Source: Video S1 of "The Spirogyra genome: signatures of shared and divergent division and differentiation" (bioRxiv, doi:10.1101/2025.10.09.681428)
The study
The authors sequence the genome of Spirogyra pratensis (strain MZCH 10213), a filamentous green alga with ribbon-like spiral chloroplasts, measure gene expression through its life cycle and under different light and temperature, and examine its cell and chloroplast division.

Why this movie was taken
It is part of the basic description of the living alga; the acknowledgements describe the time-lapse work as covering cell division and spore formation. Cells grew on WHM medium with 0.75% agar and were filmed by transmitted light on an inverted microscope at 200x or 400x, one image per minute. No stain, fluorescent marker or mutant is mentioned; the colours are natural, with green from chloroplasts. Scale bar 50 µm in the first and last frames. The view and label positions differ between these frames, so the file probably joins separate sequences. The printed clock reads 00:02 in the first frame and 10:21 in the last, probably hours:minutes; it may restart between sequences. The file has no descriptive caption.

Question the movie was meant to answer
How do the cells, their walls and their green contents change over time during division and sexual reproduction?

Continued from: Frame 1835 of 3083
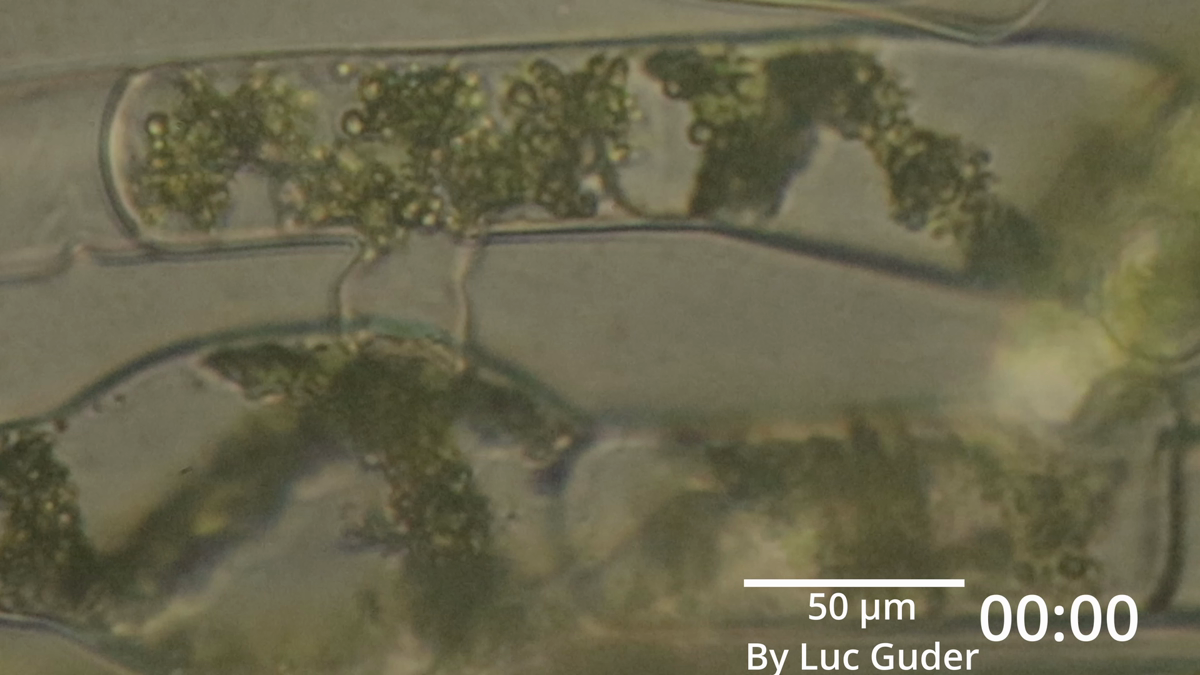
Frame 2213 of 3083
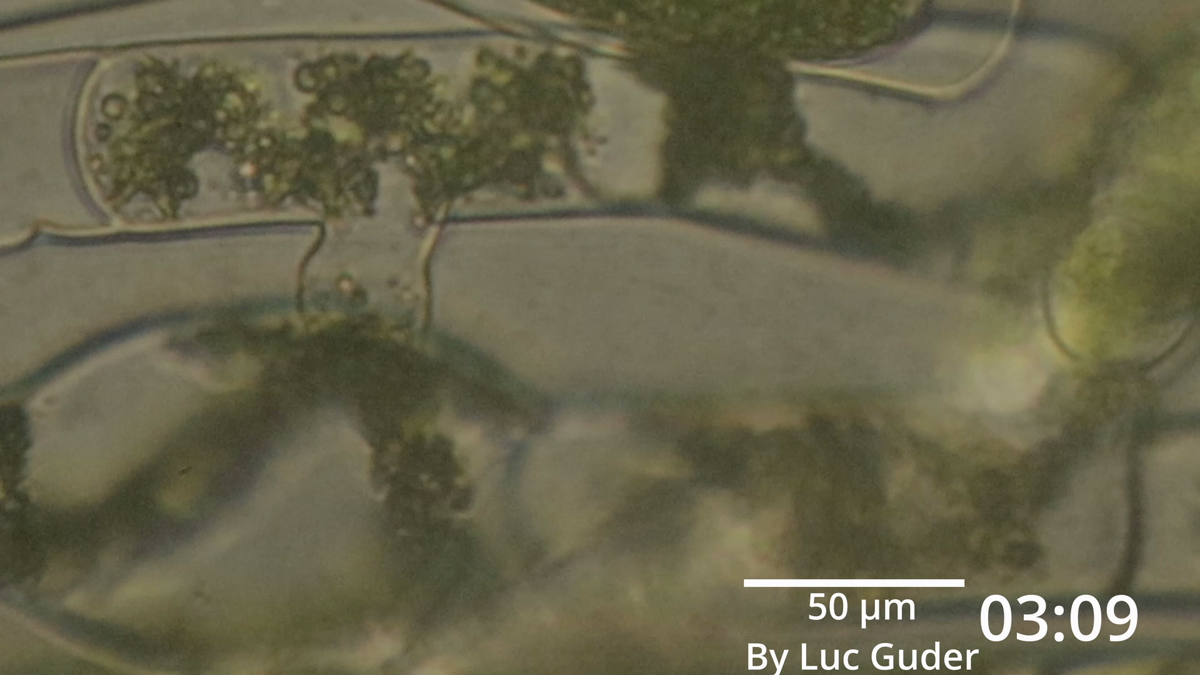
The mating pair is still waiting at the tube: over three hours neither protoplast crosses or rounds up, and the tube keeps its length and width. The first pair also waited, joined for more than two hours before its donor emptied in about half an hour, so a long pause before transfer may be normal here, although this one could have stalled.

The upper cell does reach into the tube. Its own wall leaves an open mouth there, and small granules in the tube, faint by 01:03, become distinct ringed bodies near the lower cell by 03:09. They are probably starch grains or vesicles carried in cytoplasm or the vacuole, which fits a donor but is not yet transfer. They stop at the lower cell's boundary, consistent with a closed wall there, though that arc is now too blurred to judge.

The upper chloroplast draws into tighter clumps and leaves a clear notch above the mouth, perhaps early reorganisation, although focus also changes. The dense green cell above drifts in from another filament, and the rounded body beyond the pair mainly comes into focus.

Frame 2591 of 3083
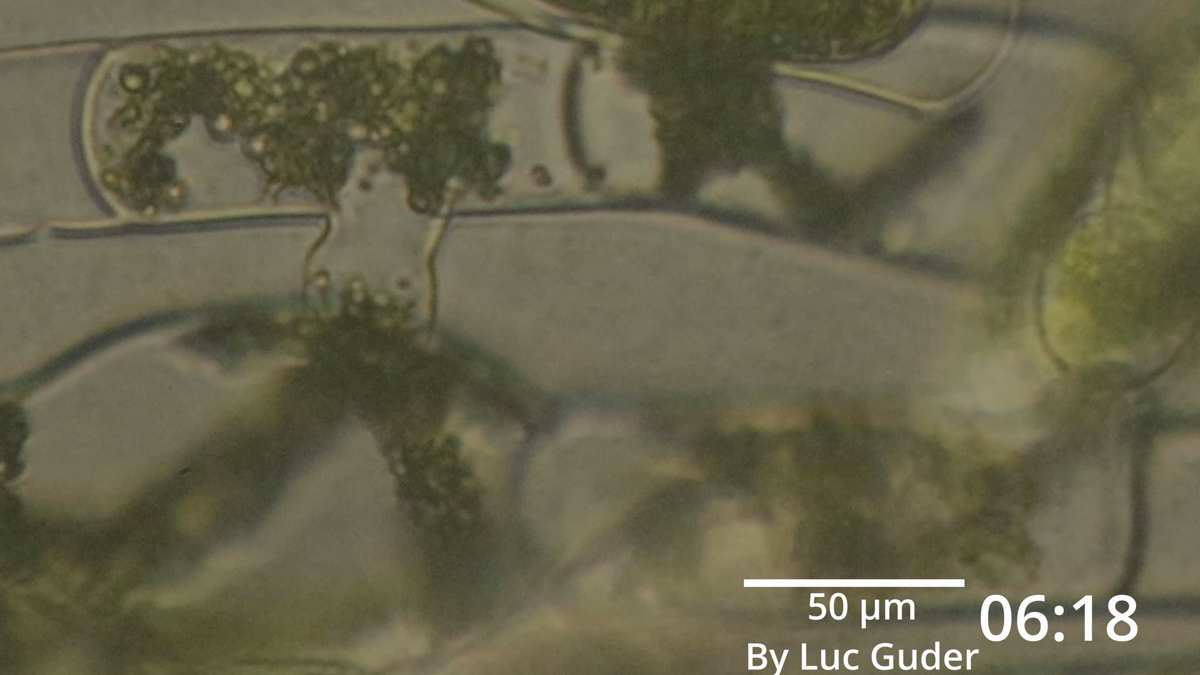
The upper cell is drawing its chloroplast together, which supports it as the donor and makes a complete stall less likely, though bulk transfer has not begun. From about 04:12 its green mass withdraws from the cross wall nearer the tube, leaving roughly 15-20 µm of clear space by 06:18, while the more distant end stays close to its wall. The ringed bodies become tightly packed. Loose granules remain in the cleared end, so the chloroplast has probably retracted within a protoplast that still fills the cell, rather than the whole protoplast pulling away; the plasma membrane is not resolved.

In the tube, granules change position repeatedly and several now sit at the lower cell's boundary, where a granular green heap reaches slightly farther up. The granules probably move in cytoplasm or vacuolar fluid. The heap could be the lower protoplast pressing into the tube, accumulated granules, or sharper focus. The lower cell shows no clear filling or rounding, so neither fusion nor the direction of transfer is established.

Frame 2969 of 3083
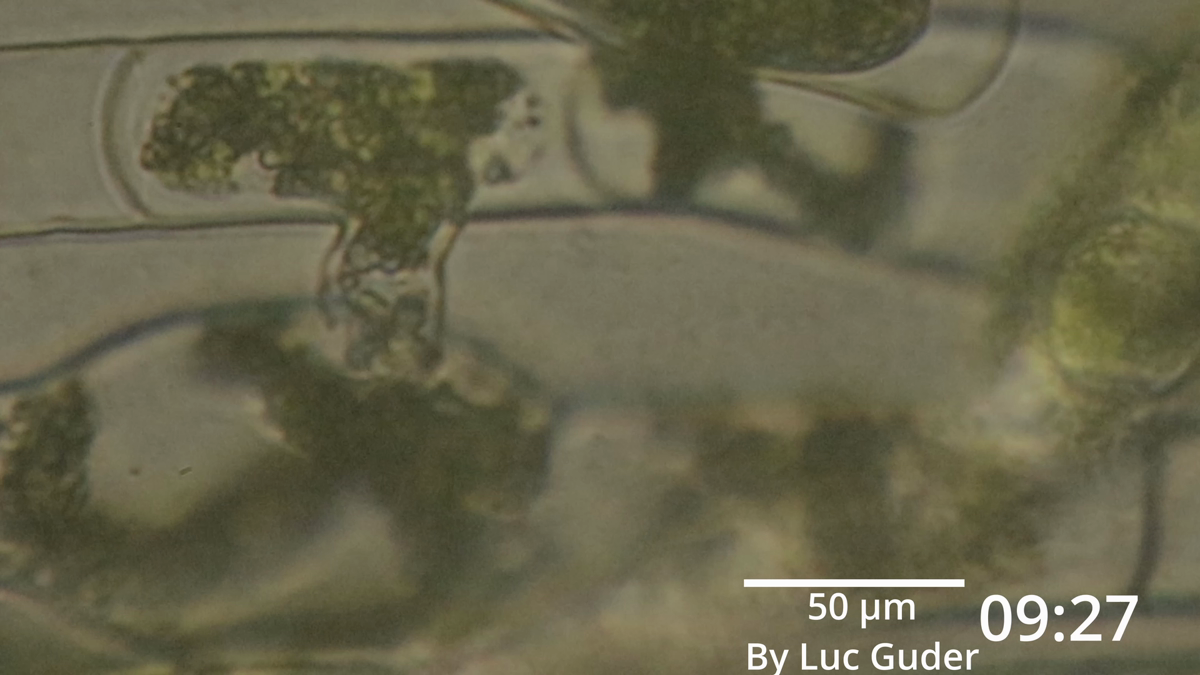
The upper cell has begun pushing its protoplast into the tube, which strongly supports it as the donor and ends the apparent stall. Until 08:54 the pair changes little: granules keep moving, and pale, looped bodies collect on the lower cell's green heap from about 06:33.

The recipient then moves first. From 09:00 a clear space opens beneath the tube as its chloroplast drops away, and by 09:15-09:18 that space spans the tube's base. Only at about 09:18-09:21 does the donor's green mass slump into the mouth. By 09:27 it has closed most of the notch, pulled about 10 µm from the previously occupied end, and advanced roughly 15 µm into the tube. This order fits the recipient making room, or reacting to first contact or opening at the tube's base, before bulk chloroplast arrives; the signal is not visible.

The whole donor protoplast is probably contracting away from its wall and losing vacuolar water, though its membrane is not resolved. Pale, lobed bodies now lie ahead of the chloroplast and extend past the lower cell's earlier boundary, so the passage is probably open; they may be vesicles or vacuolar remnants. The recipient's retreat weakens my suggestion of sustained upward pressing. Bulk chloroplast transfer and fusion are not yet visible.

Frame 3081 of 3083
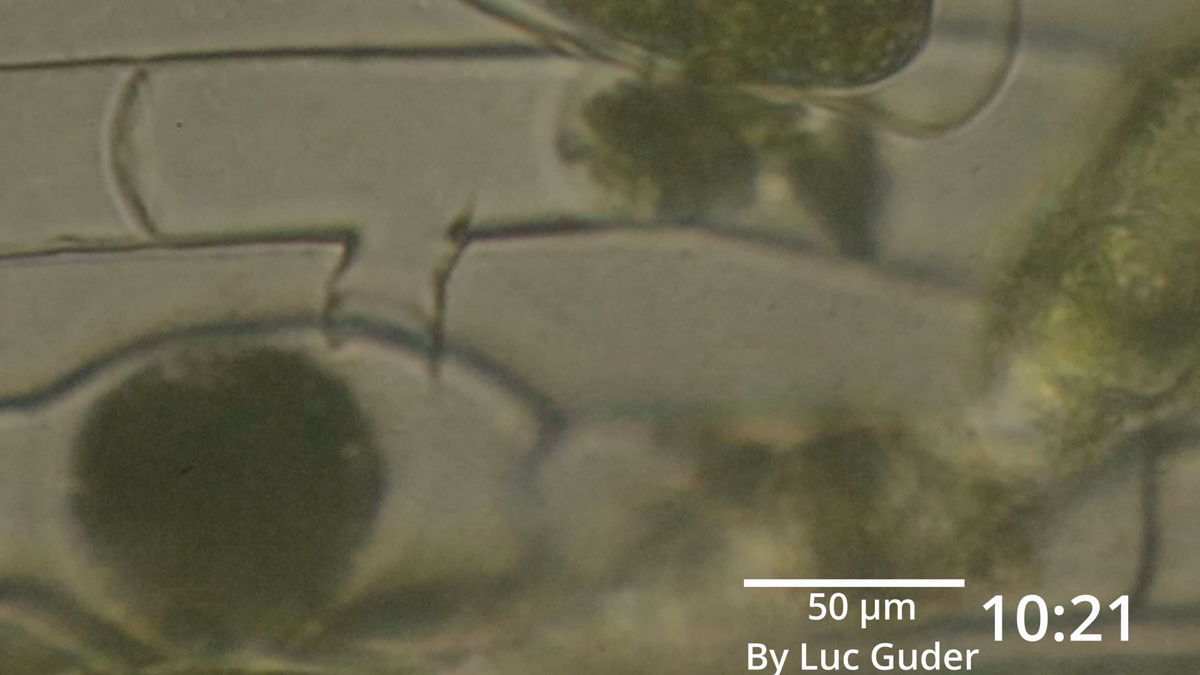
The donor has emptied completely into the lower cell, confirming the direction of transfer and the lower cell as recipient. By 09:36 its chloroplast is a rounded knob with a tail through the tube, and by 09:42 donor and tube are clear, so bulk transfer takes about 20 minutes after hours of preparation. The tube walls kink as the protoplast leaves, probably because turgor no longer stretches them.

The combined contents then compact more slowly: the recipient's remaining clear space closes by about 10:03, when the mass is about 85 µm long, and by 10:21 a smooth, nearly round mass some 70 µm wide has drawn away from the wall. It is very probably a young zygote shedding vacuolar water. Membrane and nuclear fusion are unresolved, and no thick spore wall is visible.

An arc still appears across the empty tube's base, so my early reading of it as a closed barrier was unreliable; overlapping recipient wall fits better.

After about 09:57 the chloroplast of the donor's neighbour spreads into the clear space beside their shared wall, and that wall's domed outline fades. The neighbour may be losing pressure or reorganising, although focus could dim the wall.

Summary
Spirogyra cells use the same parts, a walled cylinder, a vacuole and a movable chloroplast, for growth and for mating. The clock restarts in each of three sequences. In the first, a vegetative cell's chloroplast parts at mid-cell while a septum grows in from both sides, from about 00:47 to 01:17, and green material then re-spreads toward it. In the second, two cells are already joined by a short passage with a thin partition, last traced at 02:04; one cell's chloroplast crosses between 02:46 and 03:16, and the combined contents are a smooth body by 03:34. A second body compacts from two masses between 18:52 and 19:22, with no donor identified. In the third, two cells joined by a tube wait for hours. The donor's chloroplast retracts from one end after 04:12, the recipient's chloroplast clears the tube's base from 09:00, donor chloroplast enters the tube at about 09:21, and the donor is empty by 09:42. The recipient's contents round into a probable zygote by 10:21. Contraction probably requires expelling vacuolar water, while the old walls remain as empty cases.

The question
The movie answers it partly. Division is clear in outline: septum stubs grow inward as the chloroplast parts (frames 57-288), but mitosis, any phragmoplast and central closure are unresolved. Sexual transfer is answered clearly in two pairs: by frame 722 one donor has streamed through a passage into its partner, and frames 1835-3081 show a joined pair preparing, the protoplast entering the tube, and an empty donor beside a rounded mass. Tube formation, how the passage opens, membrane and nuclear fusion, thick spore walls and maturation are not shown. Frame 1779 leaves the second body's origin open. These few cells cannot establish typical timing.

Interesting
1. Both pairs wait joined, for over two and over nine hours, then transfer in about 30 and 20 minutes. In the second pair the recipient's chloroplast leaves the tube's base about 20 minutes before the donor's arrives. A trigger, such as opening of the passage, water expulsion or a signal between partners, may limit mating. I am confident of the timing in these pairs, but not of the cause. Membrane and vacuole dyes, with osmotic shifts during the wait, could test it.

2. The first recipient's cross wall flips outward at 00:46-00:52 and back at 02:16-02:22, shortly before transfer, as the partition in the passage is lost from view. Recipient turgor may fall before the donor moves. Later, the other pair's tube walls kink as the donor empties, which also fits lost pressure. Confidence is high for the shapes and low to moderate for the mechanics, since the cell beyond the flipping wall also changes. Pressure probes or osmotic shifts on joined pairs would test this.

3. The chloroplast clears mid-cell while the septum grows in, and green strands still bridge its open centre. Ribbons may be partly pulled aside and partly cut by the advancing wall. Confidence is moderate for the overlap in time and low for the cause. Imaging plastid autofluorescence with membrane and wall dyes, with and without actin or microtubule inhibitors, could separate the two.

